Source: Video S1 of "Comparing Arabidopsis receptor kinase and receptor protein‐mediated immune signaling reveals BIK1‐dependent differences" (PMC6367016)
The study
The authors treat Arabidopsis thaliana (Col-0 background) with purified microbial peptides and compare early and late immune responses. One peptide is flg22, from bacterial flagellin, sensed by the receptor kinase FLS2; the other is nlp20, sensed by the receptor protein RLP23.

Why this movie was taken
It is part of the comparison of early calcium responses. A seedling root expressing the genetically encoded cytoplasmic calcium sensor R-GECO1 is treated with flg22 (10 µM in the matching figure). The frames are a single tall, narrow panel in false colour, apparently from dark blue (low) to yellow and white (high); the colour scale, any image processing and the root's orientation are not stated in the text available. The printed clock runs from 00:00:00.000 to 00:09:05.700 over 171 frames, about 3.2 s apart if evenly spaced. The moment flg22 arrives is not marked in the frames seen. No scale bar is visible.

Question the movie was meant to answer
Does cytoplasmic calcium in the root change after flg22 treatment and, if so, when and where along the root?

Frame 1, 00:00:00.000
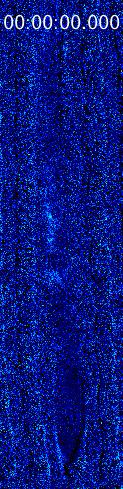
This is a strip through the inside of an Arabidopsis seedling root whose cells carry R-GECO1 in the cytosol, a sensor that fluoresces more strongly when its calmodulin domain binds calcium. Cell files run along the strip; a dark region in the central files tapers to a point, with other files on both sides, so it is not the free tip of the root. From other work, plant cells hold cytosolic calcium near 100 nM by pumping it into the vacuole, ER and cell wall space, so opening channels briefly lets calcium flood down a steep gradient. When flg22 joins FLS2 to its co-receptor BAK1, kinases such as BIK1 are activated and calcium enters within minutes, helping to drive the oxidative burst and defence gene expression. FLS2 promoter activity differs between root tissues: it is high in the stele and absent from the tip (PMC4246182).

For now the root appears to be at rest: the tapered region is uniformly low and no organised calcium rise spans the tissue. A small patch in the central files beyond its blunt end reads slightly higher, perhaps from spontaneous activity or handling stress, but one frame cannot establish this. If the signal is normalised to baseline, low here means unchanged rather than calcium-free.

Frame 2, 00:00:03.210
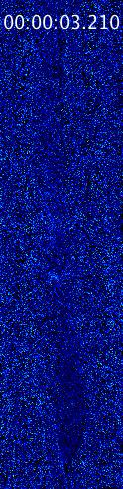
The root still appears to be at rest, with no sign of an flg22 response. Cells in the central patch beyond the tapered region's blunt end have fallen back almost to the level of their neighbours within about 3 s, leaving only a faint spot at the end of the patch nearer that region, while the tapered region stays uniformly low.

R-GECO1 releases calcium quickly enough to follow a fade like this, so a few cells may have been finishing a small spontaneous or touch-induced transient, with pumps and exchangers clearing calcium from the cytosol. However, the bright and dark rims along opposite edges of the tapered region weakened by about half over the same interval, which suggests the root moved slightly against a reference image, so the earlier patch may not have been calcium at all.

An FLS2-driven rise would be expected to build and persist over many frames, typically after a lag of tens of seconds or more in other work. This fading patch does neither.

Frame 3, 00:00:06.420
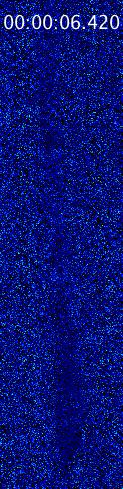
The root remains at rest: no cells show a calcium rise that stands out from the noise, and the tapered region stays low. The faint spot beyond its blunt end has now sunk to about the level of its neighbours, so whatever produced it lasted only seconds and did not recruit adjacent cells. That argues against it being the start of an flg22 response, though it still cannot separate a brief local transient from slight root movement, because the rims of the tapered region are fading over the same seconds.

The central column, and the tapered region most of all, reads as a smoother band than the speckled files beside it. If the signal is normalised to baseline, smoothness probably marks cells that were brighter to begin with, from denser cytoplasm or more R-GECO1, rather than cells with less calcium. The quiet fits either flg22 not having reached the cells or FLS2 signalling still being in its lag; without a marked addition time, these cannot be told apart.

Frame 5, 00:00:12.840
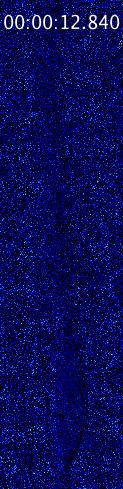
The root cells show no calcium rise: R-GECO1 increases in no part of the central files or their neighbours, and the earlier patch does not return. Instead the signal drops across the whole field within about 6 s, in every file alike. Cells clearing calcium would not all do so in step, so settling of the focus, illumination or sensor brightness is the likelier cause.

The thin dark rim along one flank of the tapered region and its point is still faintly present, on the same side as at the start, while the interior stays even. A calcium change should alter signal within the cells, whereas a rim at the boundary fits a root lying slightly out of register with a reference image. This strengthens the case that the earlier patch was partly motion.

If flg22 is already present, this silence could cover its diffusion through medium and cell walls, then receptor pairing and kinase activation before channels open. The frames show none of these steps, and the peptide may simply not have arrived.

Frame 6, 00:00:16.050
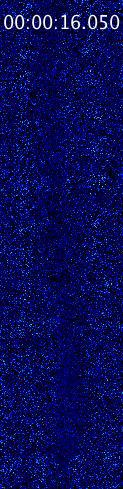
The root cells still show no calcium rise: R-GECO1 stays level along the central files and in their neighbours, and the largest flicker is scattered speckle with no cell-shaped or spreading pattern. Calcium entry and removal therefore still appear balanced across the root, within what this noisy signal can reveal.

The dark rim around the tapered region has now almost vanished, completing a fade that began with the first frame. If the signal is compared with a reference made from these early frames, the root is probably drifting slowly sideways and is now passing through its reference position, rather than having been nudged and sprung back. Slow drift would follow from settling of the seedling or its mount, and growth could contribute. Touch can itself trigger calcium transients in roots, but no such transient is seen here.

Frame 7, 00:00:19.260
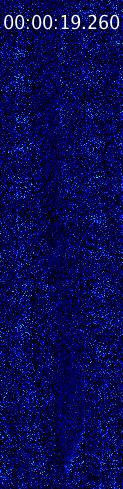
The root cells still hold cytosolic calcium near its starting level: R-GECO1 shows no rise that fills cells or spreads. The one organised change is a faint bright edge along one flank of the tapered region, down to its point. This is the flank that was dark at the start and nearly invisible 3 s ago.

A cell beside that flank could light up this way if flg22 reached it first, but the edge is thin, one-sided and little above the noise, and the tissue just inside stays even. The switch from dark to bright on the same flank is what a slow sideways drift in one direction would produce as the root crosses its reference position; repeated nudges are not needed. A true calcium influx should persist and thicken into cell-wide signal. The quiet is still compatible with flg22 not having arrived or with FLS2 signalling in its lag.

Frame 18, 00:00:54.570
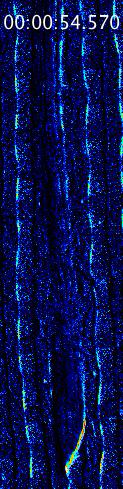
The root is drifting sideways, and no clear flg22 calcium response has begun. Thin R-GECO1 lines sharpen along the root axis, fastest between about 26 and 35 s and again between 45 and 51 s, before levelling off near 55 s. They appear along the whole length together, with no front passing from cell to cell. The tapered outline brightens strongly on one flank but darkens on the other, the reverse of the opening frame, and dark bands accompany other lines. Sideways displacement against a reference image would do this, whereas a calcium rise should light both flanks.

Vacuolated root cells confine cytosol to a thin layer between vacuole and wall, so a real rise could also trace cell borders; an early contribution cannot be excluded.

The lines outline cell files on both sides of the tapered region, and one continues beyond its point. It lies in line with the central column, so it may be a single pointed cell or the place where that column tapers out of the focal plane; these frames do not settle which.

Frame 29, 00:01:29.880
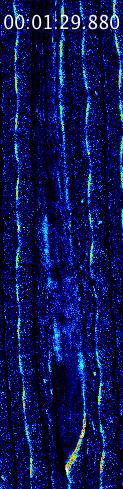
Cells in the middle of the root now appear to begin a calcium rise, the first signal here that behaves like an flg22 response. R-GECO1 brightens in several separate elongated patches in the central files: one on each flank near the blunt end of the dark tapered region, and one on a flank farther away. They are faint or uncertain at about 1:01, clear by 1:10, and still gaining brightness and length at 1:30, with a weak haze joining them. The thin boundary lines change much less meanwhile, so the sideways drift seems to have largely settled and does not readily explain these broader patches; slow focus drift still could.

The patches arise at nearly the same time rather than one igniting the next, which suggests cells crossing a threshold separately, perhaps as peptide reaches them or FLS2 signalling matures. Each patch's lengthening could be calcium spreading within a long cell or recruiting the next in its file. Probably influx through plasma membrane channels now outpaces removal, while the tapered region remains low.

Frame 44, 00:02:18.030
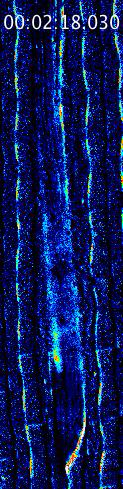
The calcium rise in the central files is strengthening and becoming cell-shaped, which supports an flg22 response over focus drift. R-GECO1 climbs strongly between about 1:46 and 2:02 in the patch bordering the blunt end of the dark tapered region, and from about 1:56 its hottest spot shifts toward that region, by over half an outer cell's length by 2:11. By about 1:46 a crossband links this patch to the opposite flank, around a darker interior. That looks like peripheral cytosol around a vacuole, so some patches I treated as separate cells may be parts of one.

The opposite flank brightens near the crossband by 2:02 and has dimmed by 2:18 while the first patch stays high, so local influx and removal are out of step. The moving hot spot could be a calcium wave, or streaming cytoplasm carrying the signal.

Fainter signal now extends along the central files away from the tapered region, whose interior remains low. The outer files show only thin boundary lines and a few cross-walls, with no clear cell-wide rise. This restriction could reflect local FLS2 competence, peptide access or the focal plane.

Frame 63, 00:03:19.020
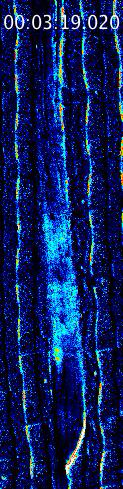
The flg22-like calcium rise is filling in across the central files, and it does so in an order. At 2:18, R-GECO1 was brightest along the flanks. Tissue on either side of the dim gap then fills across its width first, in the farther block from about 2:25 and in the nearer block from about 2:40. In the nearer block the filling proceeds toward the tapered region, reaching the middle by about 3:05 and approaching the far end by 3:19, when two broad blocks glow. The gap between them lags, though it too has begun to brighten. Influx therefore probably exceeds removal over a growing area, as activation passes from cell to cell or as cells reach threshold in sequence.

The earlier hot spot beside the tapered region fades after about 2:21 and only partly recovers by 3:19, while a brief one on the opposite flank peaks near 2:45 and fades. Local bursts therefore ride on a slower general rise.

This filling weakens my reading of the darker interior as vacuole, although cytosol lying face-on or signal from deeper cells could cover it. The tapered region stays low and the outer files show no cell-wide rise, so a uniform drift in focus or brightness is less likely.

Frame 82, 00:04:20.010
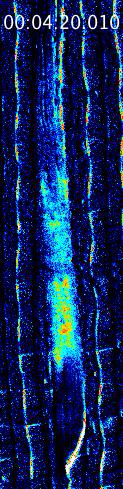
The calcium rise is still growing, and it now spreads along the central files away from the tapered region. R-GECO1 signal lengthens along one flank from about 3:28, then clearly along the other by 4:00, before the tissue between fills. Peripheral cytosol may lead, or bordering cells may respond first. The advance is only about one outer cell's length in a minute, far slower than the fast long-distance calcium waves reported in roots. Sequential FLS2 activation, perhaps as peptide penetrates, or slow relay through reactive oxygen could explain it.

The gap between the blocks also responds: it brightens from about 3:20 until near 4:05, when it is almost as bright as the farther block, so the two blocks briefly join. It is therefore calcium-responsive tissue rather than an empty junction. The farther block's gap-facing end peaks at about the same time and is already slipping by 4:20. The nearer block intensifies most, especially after 4:00, with its hottest signal in the interior, so influx there probably still exceeds pumping. The tapered region remains mostly low and the outer files show no cell-wide rise.

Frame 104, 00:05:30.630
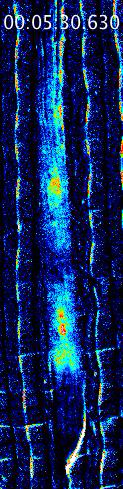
The central files now carry two calcium crests moving apart from the gap, with recovering tissue left between them. R-GECO1 falls first in the gap, soon after 4:10, and in the block ends that face it, most clearly by 4:50. Removal by pumps and exchangers probably now exceeds influx there. In the farther block the peak shifts away from the gap by more than one outer cell's length, settling near 5:20. In the nearer block the brightest tissue shifts the other way, toward the tapered region, between about 4:40 and 5:10, and signal creeps into that region's blunt end. Uniform bleaching cannot explain this, because brightness keeps rising ahead of both crests, including along the far central files. Slow cell-to-cell relay, or sequential activation outward from the cells that responded first, fits better.

As the nearer block dims, a compact spot within it stays in place and sharpens by 5:18. The farther block's peak is also compact. These could be nuclei or the dense cytoplasm around them, since R-GECO1 can enter nuclei and nuclear calcium may decay later, but no nuclear marker tests this. The tapered region's interior stays low and the outer files still lack a cell-wide rise.

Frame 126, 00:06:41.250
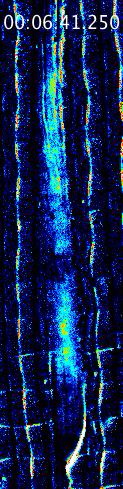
The central files are recovering outward from the gap in both directions, while calcium still rises at the two extremes. In the nearer block, R-GECO1 is lowest toward the gap; the compact spot peaks at about 5:45, then the block narrows and dims, most clearly after 6:06. Its end beside the tapered region holds up longer, and faint signal in that region's blunt end is still creeping up at 6:41. Removal therefore probably outpaces influx first where the response came first. The spot outlasts its surroundings but also fades by 6:41, which fits a slower nuclear signal or simply thicker cytoplasm.

In the farther block, the compact peak fades by about 5:53 and only flickers afterwards, while signal farther away builds into long streaks, highest near 6:10 and still strong at 6:41. Bleaching alone cannot explain dimming beside continued rise. The streaks may be narrow cells or cytoplasmic strands, though a small displacement could sharpen them.

Both blocks end fairly squarely at the gap, which is a little shorter than a neighbouring outer cell. This could be a short cell or tier of cells between cross-walls that recovered early. Outer files still show no cell-wide rise.

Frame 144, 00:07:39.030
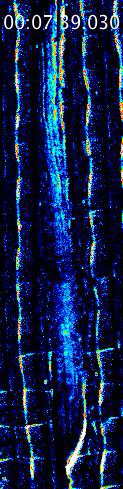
The central files are now recovering along almost their whole visible length, including the far end that was still high in the last interval. In the nearer block R-GECO1 falls steadily and both compact spots weaken, but a broad glow and faint spots remain at 7:39. The farther block keeps its far-end signal through about 7:00, then dims and narrows, with its gap-facing end lowest. The last faint rise, in the blunt end of the tapered region, levels off near 6:45. Recovery therefore runs outward from the gap, in broadly the order in which the crests passed.

R-GECO1 releases calcium within seconds, so a decline lasting a minute or more probably reflects the cells: channels closing while pumps keep exporting calcium. In other work, the plasma membrane pump ACA8 associates with FLS2 (PMC5920303) and helps to end calcium signals (PMC5853299). Outer-file interiors also darken slowly while their boundary lines keep strengthening, so bleaching or drift may exaggerate the fall, although neither would produce its order along the files.

Thin far-end streaks outlast the broad glow, suggesting that some are displaced cell borders rather than calcium-rich strands. No second rise appears, and the outer files still show no cell-wide response.

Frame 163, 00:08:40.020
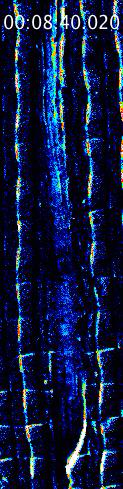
The central files are continuing to clear calcium and approach their resting level. R-GECO1 changes little in the nearer block until about 7:48, then falls steadily in both blocks, leaving the nearer one only a faint trace by 8:40. The farther block loses most signal toward the gap, while its far-end streaks persist, so recovery still lags at the end away from the gap.

A gradual loss over most of a minute probably means residual influx is waning while pumps keep exporting calcium. Receptor removal is an unlikely cause, because in other work FLS2 endosomes are scored about an hour after flg22 (PMC3873229); damping of channels or upstream kinases fits better. The upper compact spot in the nearer block outlasts its surroundings without moving, still compatible with a nucleus or dense cytoplasm.

Outer-file boundary lines stay bright or strengthen while the interiors beside them darken slightly, so displacement continues and some bleaching or focus drift may add to the decline. No second rise appears, and the outer files show no cell-wide response.

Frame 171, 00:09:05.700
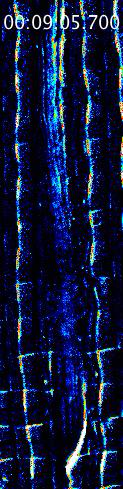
The central files are in the slow tail of calcium recovery. R-GECO1 slips only slightly over these 26 s, with frame-to-frame flicker almost as large as the loss. A faint haze survives in the nearer block and a stronger one at the far end of the farther block, so recovery looks incomplete. As cytosolic calcium nears rest, the gradual fade probably reflects pumps working against a small remaining influx. The compact spot stays in place but is barely above its surroundings, leaving its identity open.

The movie therefore shows one slow calcium rise lasting several minutes. It starts in scattered flank patches near 1:00, crests around the gap near 4:00, and then moves both toward the tapered region and away from it, with recovery following outward. It stays in the central files. These may be deeper vascular tissue: in other work the root stele expresses FLS2 strongly, and calcium measured specifically in vascular cells rises after flg22 (PMC4246182). The focal plane could also select them. Without a marked addition time or mock treatment, attributing the rise to flg22 remains an inference.

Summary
Root cells keep cytosolic calcium low by pumping it into the vacuole, ER and wall space. In other work, flg22 binding to FLS2 and BAK1 activates kinases and calcium influx; R-GECO1 reports only the calcium step. R-GECO1 showed no sustained rise for about the first minute. Rims that were dark on one side, faded, then brightened on that same side by 0:19, and boundary lines that sharpened until about 0:55, fit one slow sideways drift. Patches in the central files brightened near 1:01 and were clear by 1:10. Tissue beside the dim gap filled first, from about 2:25, and two broad blocks glowed by 3:19. The gap itself filled by about 4:05. Two crests then moved apart: one away from the tapered region, peaking near 6:10 and later toward the far end, the other into that region's blunt end by about 6:45. Recovery began in the gap after about 4:10 and followed outward, still incomplete at 9:05. Outer files showed no cell-wide rise. Their boundaries strengthened and their interiors darkened, so bleaching or drift may exaggerate the recovery.

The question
Partly. Cytosolic calcium very probably rises: cell-scale R-GECO1 signal is absent at 0:16, present along the central flanks at 2:18, strong in both blocks at 5:30 and mostly gone by 9:05. It starts near 1:00 in separate patches, lasts several minutes, crests first beside the gap near 4:00 and moves both ways along the central files. The movie cannot give the lag after flg22, because addition is unmarked, or prove that flg22 caused the rise, because no mock or *fls2* root is shown. Nor can it assign a root zone. Limiting the response to the central files may partly reflect focus; the companion nlp20 root also responds mainly in its central column, so the pattern need not be specific to FLS2.

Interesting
1. The crests travel only about one and a half outer-cell lengths per minute in each direction, and recovery follows in broadly that order. This could mean slow cell-to-cell relay, gradual peptide penetration or graded FLS2 competence. I am fairly sure of the order, unsure of the cause. Test with fluorescent flg22, local application, and *rbohD* or tissue-specific FLS2 lines.

2. A compact spot in the nearer block stays in place, peaks near 5:45 and outlasts its surroundings. It could be nuclear calcium decaying late, or dense cytoplasm. Confidence is low; test with nuclear-targeted and nuclear-excluded sensors plus a nuclear marker.

3. Cross-walls of the outer files, barely visible at 2:18, strengthen steadily to 9:05, chiefly beside the tapered region. If signal is relative to a fixed reference, this suggests displacement along the axis, perhaps uneven elongation. Drift, or calcium in thin peripheral cytosol, is also possible. I am moderately sure of displacement, unsure of growth. Test by tracking walls with a membrane marker and a ratiometric sensor, with and without flg22.

